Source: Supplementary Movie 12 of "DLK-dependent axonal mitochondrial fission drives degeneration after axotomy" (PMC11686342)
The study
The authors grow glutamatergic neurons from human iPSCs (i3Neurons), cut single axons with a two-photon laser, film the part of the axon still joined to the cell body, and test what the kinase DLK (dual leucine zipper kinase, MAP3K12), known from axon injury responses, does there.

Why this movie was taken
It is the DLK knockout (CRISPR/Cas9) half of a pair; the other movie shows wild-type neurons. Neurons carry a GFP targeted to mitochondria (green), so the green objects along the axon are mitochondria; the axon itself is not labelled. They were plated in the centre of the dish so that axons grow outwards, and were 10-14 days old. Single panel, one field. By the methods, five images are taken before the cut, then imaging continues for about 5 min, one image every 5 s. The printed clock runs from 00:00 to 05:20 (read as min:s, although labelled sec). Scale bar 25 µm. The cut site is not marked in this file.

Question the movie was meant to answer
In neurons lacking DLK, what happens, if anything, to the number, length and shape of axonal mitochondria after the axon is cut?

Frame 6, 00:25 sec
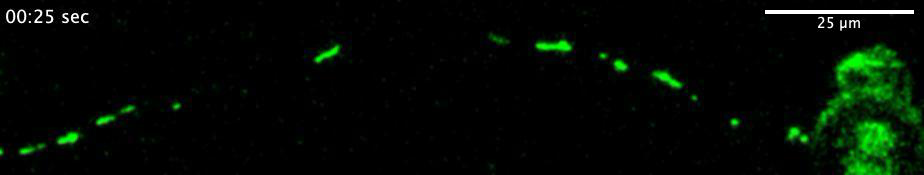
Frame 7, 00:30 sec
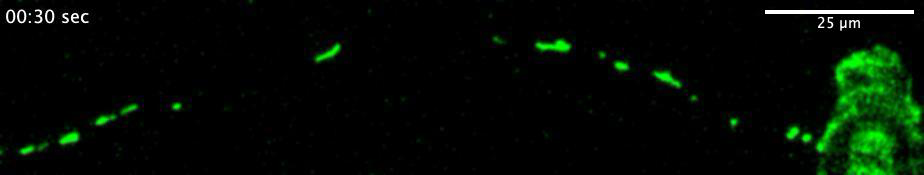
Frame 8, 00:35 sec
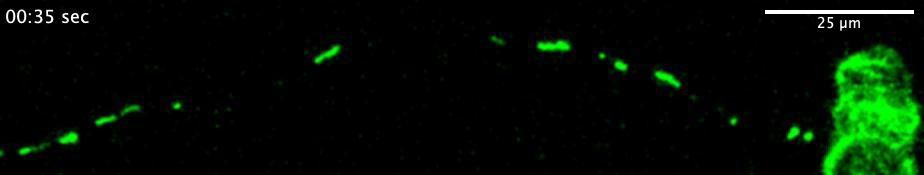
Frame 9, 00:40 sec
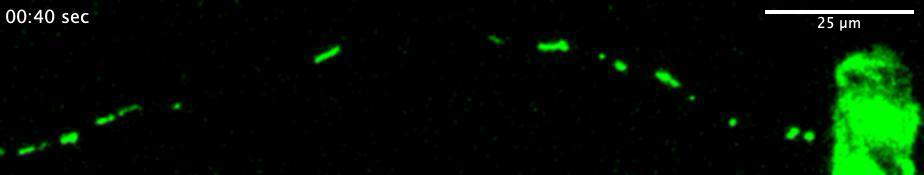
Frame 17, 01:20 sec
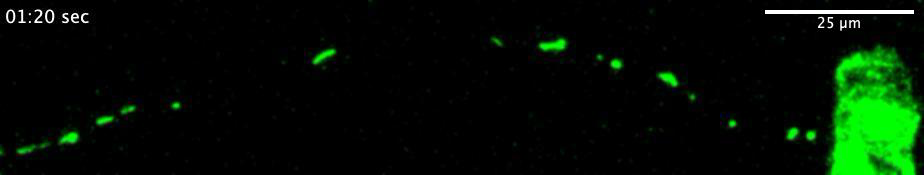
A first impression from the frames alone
Onset of shortening is staggered with distance from the cut, as if a retrograde signal survives loss of DLK. Seen: the two nearer tubules are already shorter within 10-15 s of the cut, while the far one holds about 4.9 µm until about 01:00 and then begins to fall. Imaging-wide bleaching or focus loss would not readily produce this order. Inference: a signal may spread along about 90 µm in roughly half a minute or more. That is much slower than electrical depolarisation and more compatible with spreading calcium or another diffusing or regenerative cue. If real, the injury signal still travels without DLK, and the missing step is the mitochondrion's answer to it. Only three tubules define the order.

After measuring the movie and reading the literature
Mitochondria nearer a cut shrink first
In one cut human axon lacking the injury kinase DLK, mitochondria near the wound shorten within seconds and those 90 to 135 µm away start tens of seconds later, an order also measured in a normal axon and so not a result of losing DLK.

First, what went against the claim. In the knockout, time to half shrinkage rises significantly with distance at only 1 of 4 thresholds, and longer tubules happen to lie nearer the wound. No calcium was recorded in knockout axons, and the knockout evidence is one axon. I give no propagation speed.

What is seen. When an axon is cut, ions enter at the open end and mitochondria in the stump shrink and divide. In this DLK-knockout axon the tubule 34 µm from the wound falls from 6.7 to 5.6 µm in the first post-cut image. The tubule at 91 µm holds 5.0-5.3 µm until about 01:00 and then falls to 2.9. Mitochondria at 124-134 µm, which the first reader did not use, also start late (fitted clock onsets 72.5-95 s, cut at about 22.5 s). A brightness-normalised length agrees for four tubules, gives 45 s for the noisy midway one and no call for another. Near the cut, tubules widen as they shorten, so this is rounding. The most robust statistic is shrinkage in the first 15 s: it falls with distance at 4 of 4 thresholds.

Repeat. The same early near-first pattern is significant in wild type at 3 of 4 thresholds, in the kinase-dead rescue at 3 of 4, and in the file listed as the DLK-inhibitor movie at 2 of 4; that file's identity is uncertain. In wild type, distance and starting length are unrelated at thresholds 60-100 and distance still predicts half-time. Two wild-type windows at 132-140 µm did not shorten.

Meaning. A distance-graded response without DLK is supported; the slow calcium front is not. In the one calcium movie Fluo-4 is near its maximum from 23 to 144 µm in the first post-cut image, as Supplementary Fig. 1c shows on average. A local dose, or slow filling of each mitochondrion, fits better and has precedent, but it is untested here: the calcium movie is a wild-type bundle, and the dye may hide a gradient. Nor is the mitochondrion's answer missing: all seven fitted knockout objects shrank. What the paper reports lost is the rise in number.

The source paper plots the retrograde order by number at 10-min steps and shows, without measuring it, rods becoming dots under a DLK inhibitor. I found no length or onset against distance in the knockout. Nearest outside work finds shorter mitochondria close to the injury at 2 h and a need for Drp1 and calcium uptake.

Verdict: a real, modest extension of a known wave.

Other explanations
1. A slow travelling cue (diffusing or regenerative): 17%. For: area onset fits prefer a delay at 91-134 µm over a same-time exponential (log-likelihood gain 3.3-7.4). Against: same-time start with a distance-dependent rate or sigmoid was not excluded; calcium dye rises at all distances in the first image; KO half-time vs distance is threshold-dependent, so no speed can be given.
2. Order comes from starting size or state, not distance: 15%. For: longer tubules are nearer the wound in KO, and partial correlations for half-time vanish there at 3 of 4 thresholds; the midway tubule was contracting before the cut. Against: distance is uncorrelated with length in WT (rho -0.05 at thresholds 60-100) and partial correlations there are 0.87-0.96; S302A 0.68-0.90, MOESM16 0.67-0.93.
3. Bleaching, focus loss or threshold artefact: 8%. For: fluorescence roughly halves; objects drift several pixels. Against: peak-normalised length falls while the larger tubules keep their peak (about 215-250) and near ones widen; one small tubule (43 µm) does lose its peak late. Tilted axial drift is not fully excluded.
4. 'The missing step is the mitochondrion's answer': not supported as worded. All seven KO objects fitted in a check shrank, to 0.43-0.78 of initial length; what the paper reports lost is the rise in particle number.

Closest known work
Nearest: PMC11686342 (source, opened): retrograde order of fission by particle number at 10-min, 100-µm resolution. Left as new: timing of shrinkage within 150 µm and its presence without DLK. PMC8209475 (opened): after axotomy mitochondria nearest the injury are shorter than more proximal ones at 2 h; in vitro shortening needs Drp1 and the mitochondrial calcium uniporter; differs in species, time scale and no DLK test in the passages read. Note it disagrees with a simple 'shrinkage without fission' reading, as shortening there is Drp1-dependent. PMC9915495 (preprint, opened at passages): same statements. PMC3264548 (opened at passages): calcium waves within seconds of axotomy in Drosophila. PMC8973397 (not opened, abstract): calcium entry after DRG axotomy.

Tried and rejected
A speed of about 1 µm/s (0.98 s/µm): withdrawn, because the KO slope depends on threshold. Whole-field bleaching as the cause (decline is staggered). Half-maximum length for the far tubule (a pre-cut dim waist splits it: 2.8 vs 4.7 µm). The midway tubule as a clean onset. Onset fits from kymograph occupancy, pinned to the search limit for many windows and uncorrelated with distance in S302A (rho 0.13). Calcium front speed from Movie 2 (unresolvable). Literature searches for a closer report found none.

